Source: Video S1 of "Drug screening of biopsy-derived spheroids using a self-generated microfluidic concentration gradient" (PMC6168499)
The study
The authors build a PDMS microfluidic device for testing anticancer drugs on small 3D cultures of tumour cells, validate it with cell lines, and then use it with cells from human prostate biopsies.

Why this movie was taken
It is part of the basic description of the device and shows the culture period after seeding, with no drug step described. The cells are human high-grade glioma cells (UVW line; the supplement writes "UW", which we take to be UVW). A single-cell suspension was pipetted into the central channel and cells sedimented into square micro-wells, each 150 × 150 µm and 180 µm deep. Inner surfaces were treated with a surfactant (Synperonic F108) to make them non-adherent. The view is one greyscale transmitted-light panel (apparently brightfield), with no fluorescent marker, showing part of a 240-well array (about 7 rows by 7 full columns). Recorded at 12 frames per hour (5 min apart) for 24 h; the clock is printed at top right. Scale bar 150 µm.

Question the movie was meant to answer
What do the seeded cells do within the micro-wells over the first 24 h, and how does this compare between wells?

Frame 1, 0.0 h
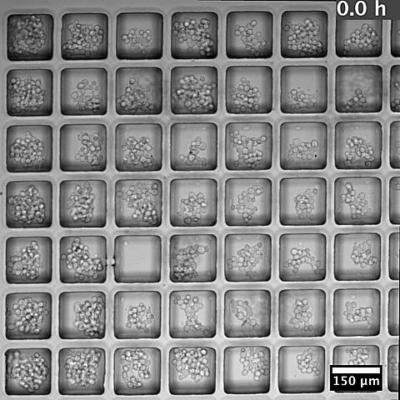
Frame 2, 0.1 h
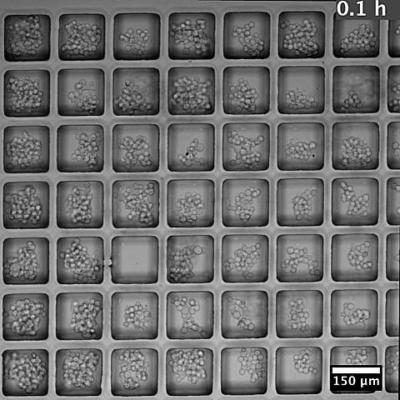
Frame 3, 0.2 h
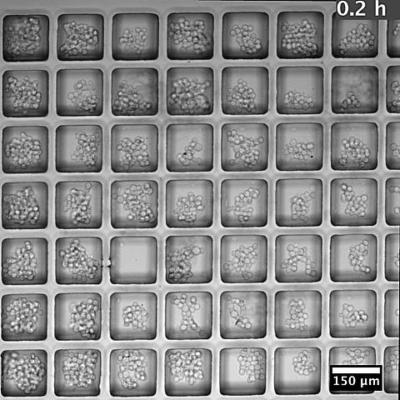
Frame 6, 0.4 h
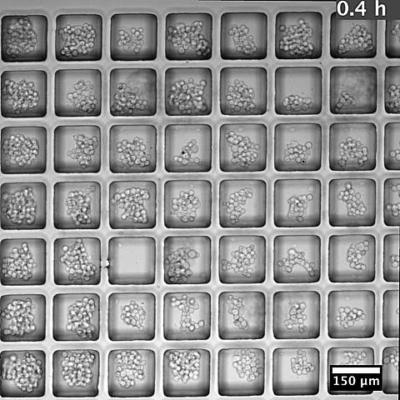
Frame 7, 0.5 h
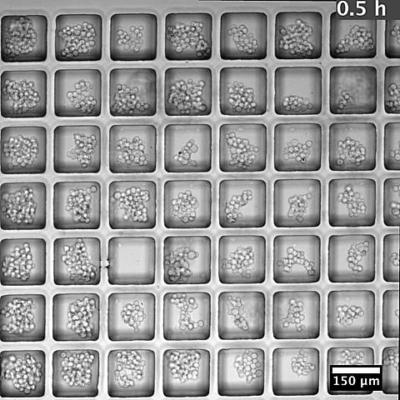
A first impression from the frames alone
Cell masses stay suspended over well mouths for hours, then drop in one step as already cohesive bodies. Seen: blurred shadows lie over these wells before arrival, in the second row's seventh well from the first frame until about 15 h. Each mass then appears within one five-minute step, near frames 31, 183 and 193. The early mass arrives as a floor-filling layer, whereas the sixth-row mass arrives as a lobed body. Inference: cells stranded across the openings may bind one another into a raft that spans the 150 µm mouth. As the raft compacts it could lose its supports and fall, so its own contraction would set the release time. Flow, stage jolts or slow sliding off the wall tops are rival explanations. The background describes only sedimentation of single cells, and late delivery of pre-formed aggregates would change well-to-well size and aggregate age in a drug test.

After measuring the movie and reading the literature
Stranded cell clumps drop into wells hours late
In one tray of tiny wells, three out-of-focus masses of tumour cells lay across the walls between wells for 2.5 to 16 hours, then each appeared on the floor of one well within five minutes, and those wells ended with large clumps.

What releases the masses is untested: there is no mouth-level focus, contractility block, flow marker or second device. What follows is three events in one movie.

Most wells do what the authors describe: settled glioma cells draw together into one clump. Three of the 49 wells in view differ. Blurred shadows lie over them and over adjoining wall tops. A loose cell layer appears in row 2, well 3 at frame 31 (2.5 h), a dense body in row 2, well 7 at frame 184 (15.2 h), and a lobed body in row 6, well 6 at frame 193 (16.0 h).

The decisive test uses the walls, where cells inside wells cannot confuse the signal. Across 84 wall strips from frame 8 onward, the four largest one-frame changes are all shadows vanishing beside these wells, at 17 to 40 times the noise, and three of the four coincide with the arrivals. Material therefore leaves the wall and reaches the floor within the same five minutes. The image does not shift then, and a movie-wide brightness change at frames 46-48 triggers no fall. Focus change, splicing and a stage jolt are poor explanations; a weak shared disturbance for the two late falls, 45 min apart, is not excluded.

The fourth jump shows one mass losing one support before another: over row 2, well 7 it leaves the right wall at frame 96 and the lower wall 7.3 h later, when it falls. That is one of three. A fourth one-step arrival, in row 5, well 4 at frame 11, had no wall shadow beforehand, so stranding across a wall does not account for every late arrival.

Self-contraction as the timer has evidence each way. In row 6 the measured shadow shrinks by about a third and retreats about 60 um; in row 2, well 7 the lower shadow roughly doubles before the fall. The third mass was not measured and landed loose. Passive sliding fits at least as well. 'Already cohesive' holds for two of three.

The three receiving wells end with clumps about 90-115 um across, against 45-60 um in four nearby wells chosen for comparison (by eye). Late delivery probably adds size and age scatter to the inlet gradient that the paper uses to explain size, but any effect on drug response was not tested.

The passages read describe only sedimentation. Fig 1D has a similarly hazed well without comment; Fig 2 and Video S2 do not bear on it; Figs 3 and 4 and the supplementary figure images were not viewed. Cells on walls falling into wells are known from PMC4981302; what remains new is the hours-long stay and one-step arrival of whole masses, which eight searches did not find described.

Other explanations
1. Passive sliding, tipping or drift until the mass overhangs a mouth. For: the row-6 shadow edge moves toward the receiving well; the r2c7 shadow leaves one wall and grows over another. Against: the row-6 wall shadow stays nearly constant for hours and the far margin of c6 does not darken. About 45%; may act together with compaction, and the data do not separate them.
2. Flow pulse or stage jolt as trigger. Against: times 2.5, 15.2 and 16.0 h, shifts <=0.07 px, no fall at frames 46-48. The two late falls are only 45 min apart, so a shared weak disturbance or local flow is not excluded. About 12%.
3. Focus change or splice. Against: the rest of the array keeps focus and content; wall shadow lost in the frame that the floor gains material. <3%.
4. Debris or ceiling-held material making the haze. Debris is unlikely, as the haze goes when cells land (<5%). Cells held on the ceiling and then released cannot be strictly excluded without a second focal plane (about 7%).
5. Crawling or proliferation within the well. Against: arrival within 5 min. <2%.

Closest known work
Nearest opened: PMC4981302 (passages): cells seeded on flat areas between microwells are a known loss, and cells on top of thin walls 'apparently fell' into wells. Same: cells on walls entering wells. Left as new: whole masses that stay across walls for 2.5-16 h and arrive in one 5-min step (3 events).
PMC5003351 (passages): hepatoma cells outside microwells attach to the flat surface and grow there; no fall.
PMC6023212 (passages): imaging of aggregation in agarose microwells; nothing on wall-top masses in the terms searched.
PMC6345430 and PMC12844868, keyword searches: nothing relevant found.
PMC6308197 (not opened, abstract opening only): rod microtissues shrink in non-adherent moulds; the general process, not release from a ledge.

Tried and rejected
High-pass texture per well saturated and isolated only r2c7. Two automatic outlines of spheroids failed by filling the well, so sizes are by eye and the comparison wells were chosen, not sampled. Margins of r6c6 were contaminated by its own spheroid. r3c7 near frame 43 shows gradual rearrangement, not an arrival. Wall strips around r5c4 show no shadow before its frame-11 arrival, which counts against one mechanism for every late arrival; it may have been higher, or elsewhere in the well. r1c1 changes over frames 11-18 and was not resolved. Contraction and sliding could not be separated in one blurred plane. Eight literature searches found no late drop of a suspended aggregate; openly licensed papers only.

